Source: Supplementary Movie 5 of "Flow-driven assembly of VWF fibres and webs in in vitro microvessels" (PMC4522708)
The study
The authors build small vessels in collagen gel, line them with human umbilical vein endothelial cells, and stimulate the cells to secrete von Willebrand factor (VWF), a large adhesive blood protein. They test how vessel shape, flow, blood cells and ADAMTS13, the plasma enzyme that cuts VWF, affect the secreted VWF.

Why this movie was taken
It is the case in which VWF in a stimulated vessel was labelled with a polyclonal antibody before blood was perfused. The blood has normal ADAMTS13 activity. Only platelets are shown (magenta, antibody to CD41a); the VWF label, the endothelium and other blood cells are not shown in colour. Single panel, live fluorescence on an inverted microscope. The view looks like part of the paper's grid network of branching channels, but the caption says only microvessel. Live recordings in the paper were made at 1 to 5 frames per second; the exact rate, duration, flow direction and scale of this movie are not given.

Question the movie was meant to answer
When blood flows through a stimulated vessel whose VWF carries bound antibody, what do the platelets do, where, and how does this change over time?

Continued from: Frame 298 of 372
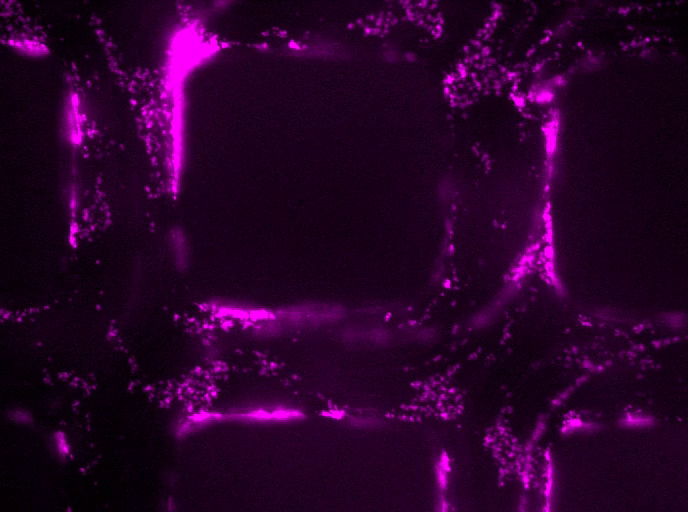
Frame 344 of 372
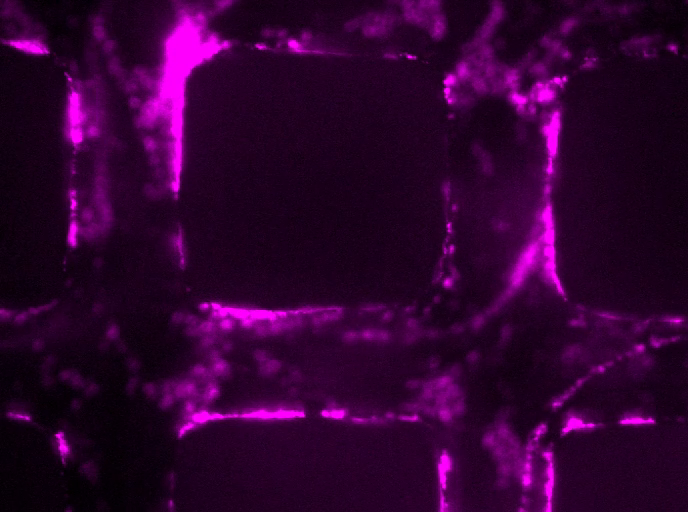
Platelet deposits keep thickening rather than levelling off. Up to frame 329, with field and focus steady, the surface colonies change little: their resolved platelets number only a few per cent more, so most gain is not in new singles. The neighbouring sidewall instead brightens by about 8% and the fork by nearly a fifth above the tissue background, and the corner clump spreads although its centre is too bright for the display to show more. Isolated platelets keep the same brightness, so this is added material, not a brighter recording. No large loss is seen, so capture still exceeds removal on walls and strands.

Focus then moves from the floor or roof back toward mid-lumen at about frame 332, so the blurred colonies have not detached. In this plane the haze lower on the central sidewall resolves into a thin line of platelets, confirming the small deposit suspected earlier. A bare gap still separates it from the main row, so attachment remains patchy.

The lower-junction strand sharpens into a beaded curve standing clear of the island corner, and the fork's free branch also becomes clearer. This supports platelet-coated VWF spanning the lumen, where flow would keep it stretched. Strands under tension this long despite ADAMTS13 fit antibody protection, but densely packed platelets or VWF bundling could also hinder cleavage.

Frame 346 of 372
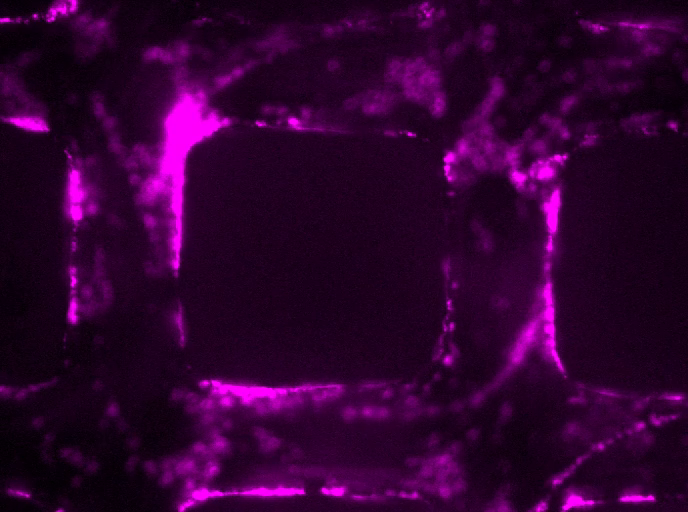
Attached platelets hold at the central junction, and the strand at the central island's corner has outlasted its time out of sight. The view moves back along the network in the last frame, bringing that junction and the channel beyond it fully into sight. The islands and their deposits keep their relative positions, so the newly visible platelets are not new captures. The strand still leaves the corner clump as a soft, beaded line curving into that channel, much as it did when traced from frame 92. Platelet-coated VWF, unseen here, has therefore probably kept its anchorage despite normal ADAMTS13.

Platelet colonies in this channel and rows on the opposite wall repeat the patchy pattern seen at other junctions. In the same frame, a faint streak beside the facing sidewall disappears and the haze along the fork's free branch weakens, while their wall-bound platelets stay. Passing platelets that smeared during the exposure would explain both, although slight refocusing could too; neither shows strand cleavage.

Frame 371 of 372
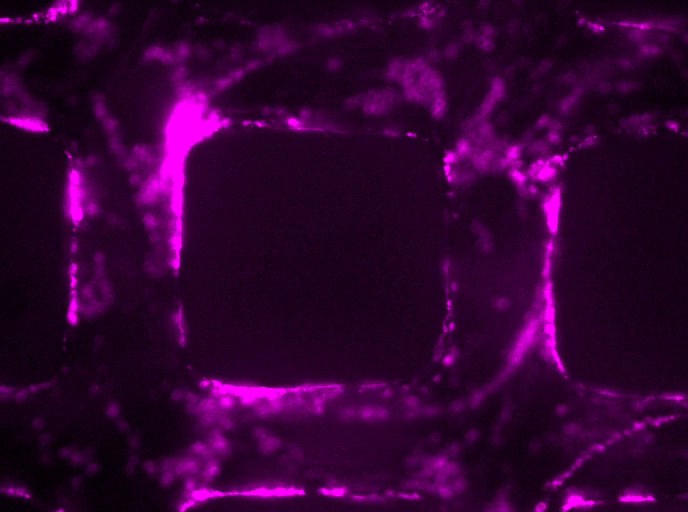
Platelet deposits end the movie still gaining slowly at several sites, with blood flowing past them. Since the view moved back, the lower-edge deposit has brightened by about a tenth above the tissue background and the facing and central sidewall rows by about 6 or 7%, while the fork has not gained. The corner clump's outline barely changes, but it is too bright for the display to report further filling. Colonies and the beaded lower-junction strand keep their places. A faint band sweeps through the channel below the central island in one exposure and is gone in the next, probably an aggregate smeared in passing.

A knot of platelets appears abruptly beneath the lower-edge deposit at about frame 358 and stays, most likely a newly caught aggregate. The fork's branch can be followed from the facing sidewall across the junction toward the platelet row below the central island. It is therefore probably tethered at both ends, so "free branch" was likely wrong, although overlapping depths could mimic a connection.

Platelets thus gather early at corners, thicken in place and coat strands, probably VWF, that outlast the recording. This fits antibody shielding VWF from ADAMTS13, but proof requires an antibody-free comparison.

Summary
Stimulated endothelium secretes VWF, and flow can stretch anchored multimers so that A1 captures platelets through GPIbα while A2 becomes open to ADAMTS13. Here VWF carries antibody and is unseen; CD41a shows platelets, not activation. No attached platelets are resolved through frame 17, and blood probably enters near frame 20. By frame 49, singles and clumps are held at island corners and nearby walls. From frame 51, aggregates pass, lodge briefly or slide along the walls. From about frame 92, platelets mark curved strands, probably VWF, across junctions. Some aggregates leave (frames 104–109, 125–154); the large one that arrives at frame 161 mostly merges into the corner deposit by 212. Walls, strands and corner then keep thickening to the end, while the number of single platelets in the surface colonies changes little. Focus shifts (frames 25–30, 80–89, 222–227, 258–266 and near 332) and field moves (245–250 and 346) exaggerate some changes. The file repeats each exposure two or three times, so its 372 frames hold about 156 exposures, roughly 0.5–2.6 minutes if all were kept at the paper's recording rates; the true timing is unknown.

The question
Platelets adhere, stay and build up. They start at corners and adjoining sidewalls (frame 49), are joined by snagged aggregates (68–212), coat strands spanning junctions (92 onward), and thicken in place through frame 371 without a clear plateau. Some aggregates slide, shed pieces or leave, mostly before frame 212, but no large-scale clearance is seen. The movie answers what platelets do and where clearly, but rates only partly, because focus and field change and the corner saturates. It does not show why deposits persist. Antibody may shield VWF from ADAMTS13: in shear assays, one of eight monoclonal antibodies to VWF, against A2, reduced cleavage while the others did not (PMC3133621), so a polyclonal mixture might. Rapid supply or crosslinking could instead outpace cleavage. The companion normal-ADAMTS13 movie gains most of its platelet area early and little later, whereas the ADAMTS13-inhibited one keeps filling. Continued gain here resembles the latter, but magnification and vessel region differ, so this is only a hint.

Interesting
Capture favours certain corners, and strands curve similarly at successive junctions (frames 245, 371), while other wall stretches stay nearly bare. Local flow may stretch VWF there, or anchoring may be uneven. I am confident of the pattern, not the cause. Reversing flow, with VWF imaging and flow modelling, would separate these.

Aggregates creep along sidewalls and meet different fates: one slides to the end of a wall row and leaves (frames 68–109), one sheds much of itself within one exposure and then slips away (125–154), and one is mostly retained (161–212). GPIbα–VWF bonds may slip or tethers extend, with αIIbβ3 later helping retention. The movement is fairly certain; the mechanism is a guess. Faster imaging with A1 or αIIbβ3 blockade would test it.

Late growth comes mainly from thickening of walls and strands, not from more single platelets on the surface (frames 266–330). Platelets already held may recruit others, or VWF still exposed may be concentrated at those sites. I am fairly sure of the pattern, because single-platelet brightness stays constant over those frames, but not of the cause. Volume imaging with VWF label, then differently labelled platelets added late, with and without αIIbβ3 blockade, would distinguish these.

